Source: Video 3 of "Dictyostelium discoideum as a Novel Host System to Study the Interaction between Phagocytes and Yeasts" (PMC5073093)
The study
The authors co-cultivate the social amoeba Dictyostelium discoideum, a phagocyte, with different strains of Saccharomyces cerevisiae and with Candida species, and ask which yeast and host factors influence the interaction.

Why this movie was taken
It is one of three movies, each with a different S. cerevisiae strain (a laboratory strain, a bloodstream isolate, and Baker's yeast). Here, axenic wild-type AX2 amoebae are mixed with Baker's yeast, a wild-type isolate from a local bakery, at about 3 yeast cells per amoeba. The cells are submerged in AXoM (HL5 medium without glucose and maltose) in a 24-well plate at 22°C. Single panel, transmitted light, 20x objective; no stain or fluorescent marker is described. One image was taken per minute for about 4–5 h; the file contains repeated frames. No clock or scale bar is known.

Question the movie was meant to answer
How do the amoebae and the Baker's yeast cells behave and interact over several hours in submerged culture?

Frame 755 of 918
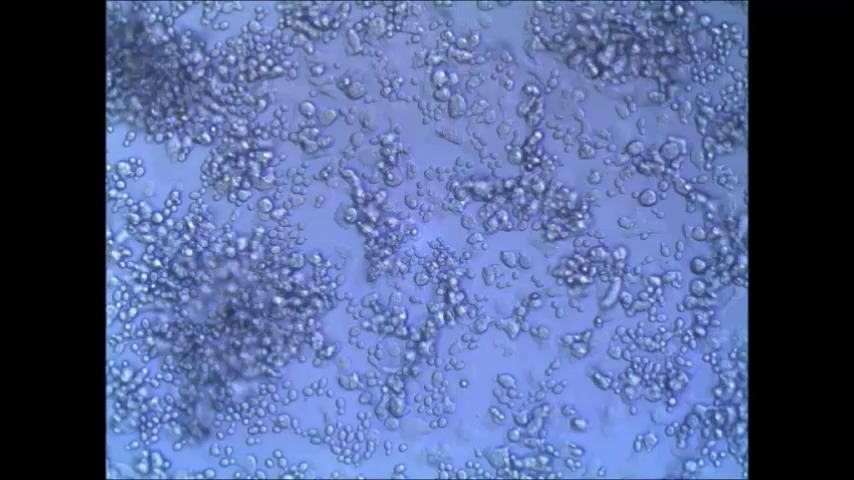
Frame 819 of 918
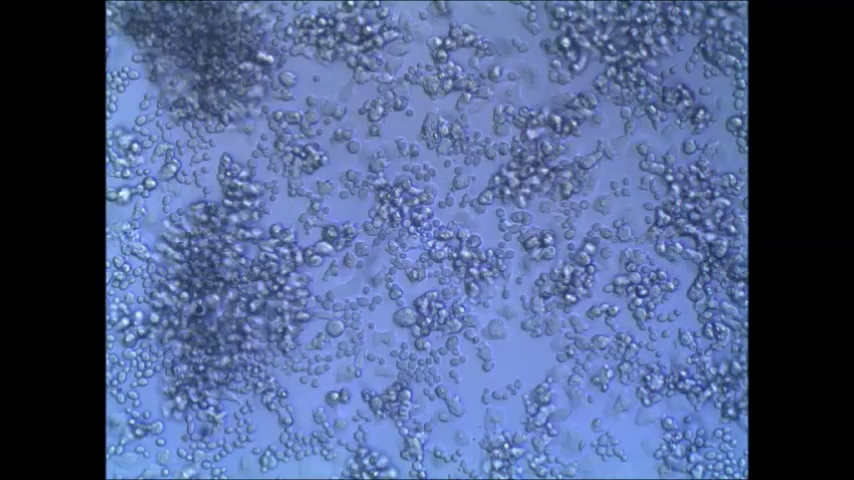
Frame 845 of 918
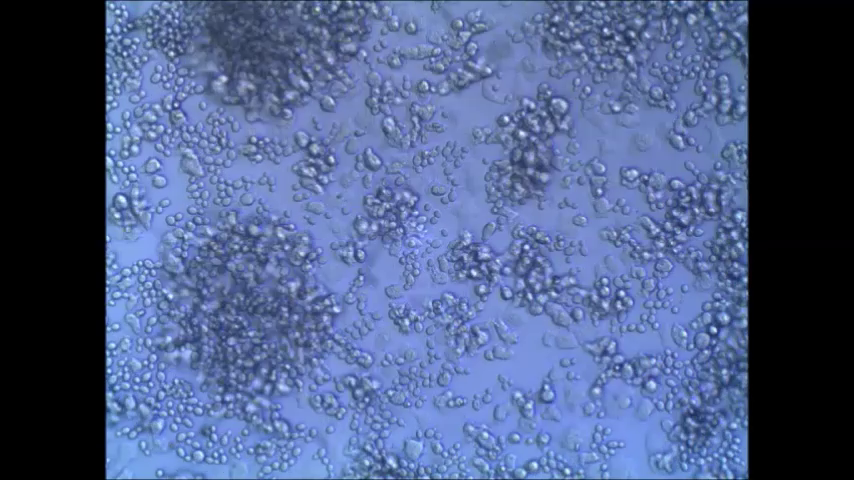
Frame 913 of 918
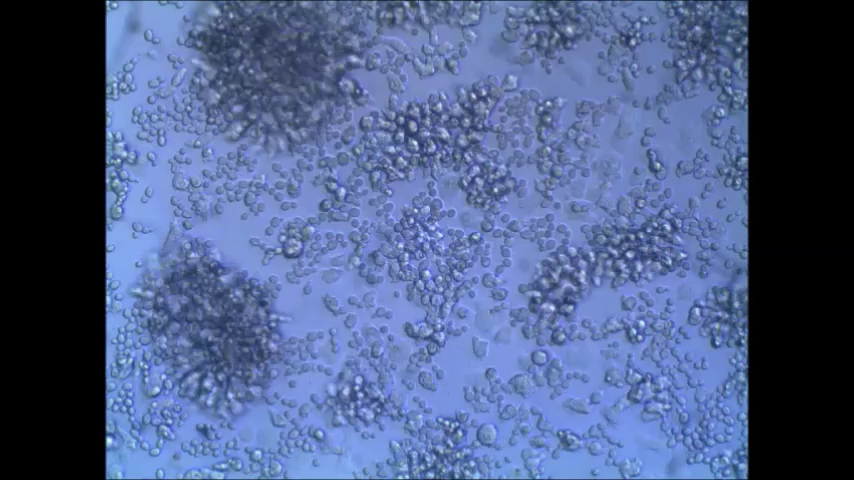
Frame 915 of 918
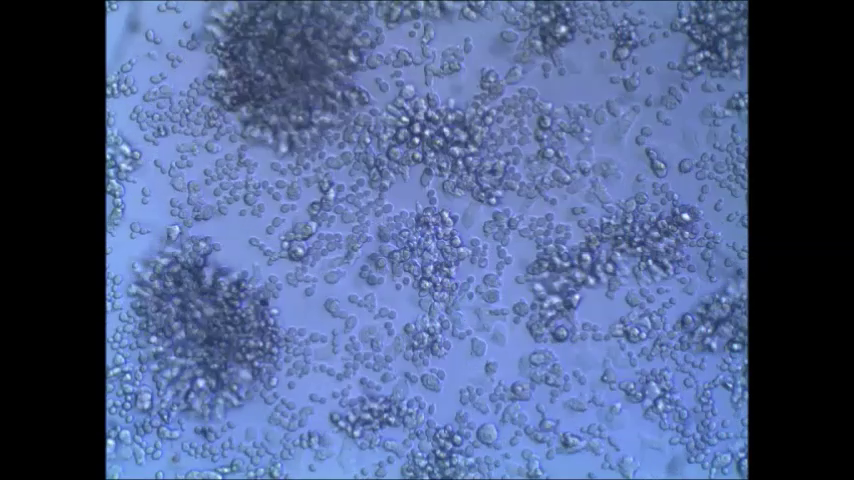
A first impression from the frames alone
Possible sorting: heaps rich in large elongated cells, surrounding single-layer lawn mostly smooth yeast-like ovals. At the start, spread and angular amoebae are scattered among the ovals. Late in the movie, the cells between the big heaps are mostly smooth small ovals, while heap rims consist of larger, elongated, amoeba-like cells. This may be more than a mixed clump that leaks yeast. Amoebae could be gathering with one another and partly excluding yeast, as in active sorting or phase separation. Composition is inferred from shape in unlabelled images, and stacking hides the heap interior.

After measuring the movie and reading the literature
Late amoeba-yeast heaps: sorting suggested but not shown
Late in this amoeba and yeast culture, one large heap visibly contains yeast-sized cells and the other mostly shows larger cells, but the cells left outside show no clear loss of amoebae and the filmed scene changes partway, so sorting of the two species cannot be established.

The test that would decide this, labelled amoeba and yeast counts inside and outside heaps, cannot be made on these unlabelled images. What follows is one movie, judged by shape.

The first reader saw late heaps edged by large elongated cells, a lawn of smooth ovals, and suggested that amoebae sort themselves from yeast. Part of this is visible: at frame 913 elongated amoeba-like cells project from parts of both left heaps, and some patches between them are mostly budding ovals.

The heap interior is uneven. In 16 crops, distinct yeast-sized bodies appear in 8: 6 of 8 in the lower-left heap, but only 2 of 8 in the upper-left one, and 1 of 4 in the last frames. The lower heap therefore looks mixed, while the upper one leaves the reader's view open. Some small bodies may be swallowed yeast, since the paper measures about 45% uptake at 4 h, or blurred parts of amoebae.

The lawn gives no clear answer either. The amoeba-like share, counted by eye in shuffled crops, was 0.31 early and 0.33 late in one set; in a stricter set it fell from 0.37 to 0.28, the predicted direction, but not significantly (p=0.13). Even a real fall would follow from amoebae leaving and yeast growing, without exclusion.

The comparison also crosses a break. Between frames 751 and 755 the heap map correlates at 0.053, whereas all other successive pairs reach at least 0.82, and no shift restores fine detail. The stage moved, time was lost, or both, so late heaps cannot be followed back. Heaps did grow before the break.

Heaps change between images more than the lawn, though height and focus contribute. I infer, without a test, that crawling amoebae clump, perhaps on starving, and carry some yeast. Dictyostelium is published to carry attached beads into clusters. Flocculation remains a rival; the authors' tube test in YPD shows Baker's yeast in suspension, but AXoM was not tested.

Neither other movie has such heaps, so sorting is not testable there.

The source supplement already reports that yeast and amoebae form clumps, from putative flocculation and putative starvation. Figures 2 to 4 do not show heap composition. What remains is a reported mixed clumping, an unproven sorting idea, and a scene change that anyone measuring this movie should know about. Two-colour imaging with amoeba-only and yeast-only wells would settle it.

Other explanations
1. Active sorting or partial exclusion of yeast, 15%. For: upper-left heap mostly larger shapes (6 of 8 crops), elongated rims, yeast-rich patches, amoeba share 0.37 to 0.28 in set 2 (p=0.13). Against: lower-left heap with yeast-sized bodies in 6 of 8 crops, no change in set 1, scene change. Departure of amoebae plus yeast growth (AXoM growth, Figure 3C) would also leave a yeast-rich lawn without exclusion. 2. Yeast flocculation trapping amoebae (part of the authors' reading), 15%. For: yeast-sized bodies in heaps. Against: tube test, fast remodelling, loose yeast patches at the end. Not tested in AXoM. 3. Apparent composition difference from the scene change, focus reversal and stacking, 10%; this weakens every early-late comparison but does not create the heaps.

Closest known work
Source PMC5073093 (opened in passages): same mixed clumps; composition not measured. Nearest outside paper PMC6364505 (opened in passages): Dictyostelium carries attached beads into merging clusters; same gathering of cargo, but beads in buffer, not live yeast in medium. PMC2586364 (opened): Dictyostelium strains segregate during development; sorting between amoeba strains, labelled. PMC4184345 (opened): up to 15% of starved amoebae stay outside aggregates; no yeast. PMC5900056 (searched for clump, aggregat, starv; no match). Left as new: no biological finding established; only the observation that the two heaps differ in visible yeast-sized bodies, and the scene change.

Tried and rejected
Heap darkness works within the main movie but is not comparable across movies. Phase correlation did not recover a shift at the cut, although it locked to zero on four ordinary pairs; the coarse translation has no fine match. Lawn counts gave no significant change. My first statement that the heaps in general are full of yeast-sized bodies was narrowed after the 16-crop check: 8 of 16, unevenly split. No automatic classifier was attempted, as focus reverses contrast. Not run because impossible here: two-colour ratio, amoeba-only and yeast-only controls in AXoM.

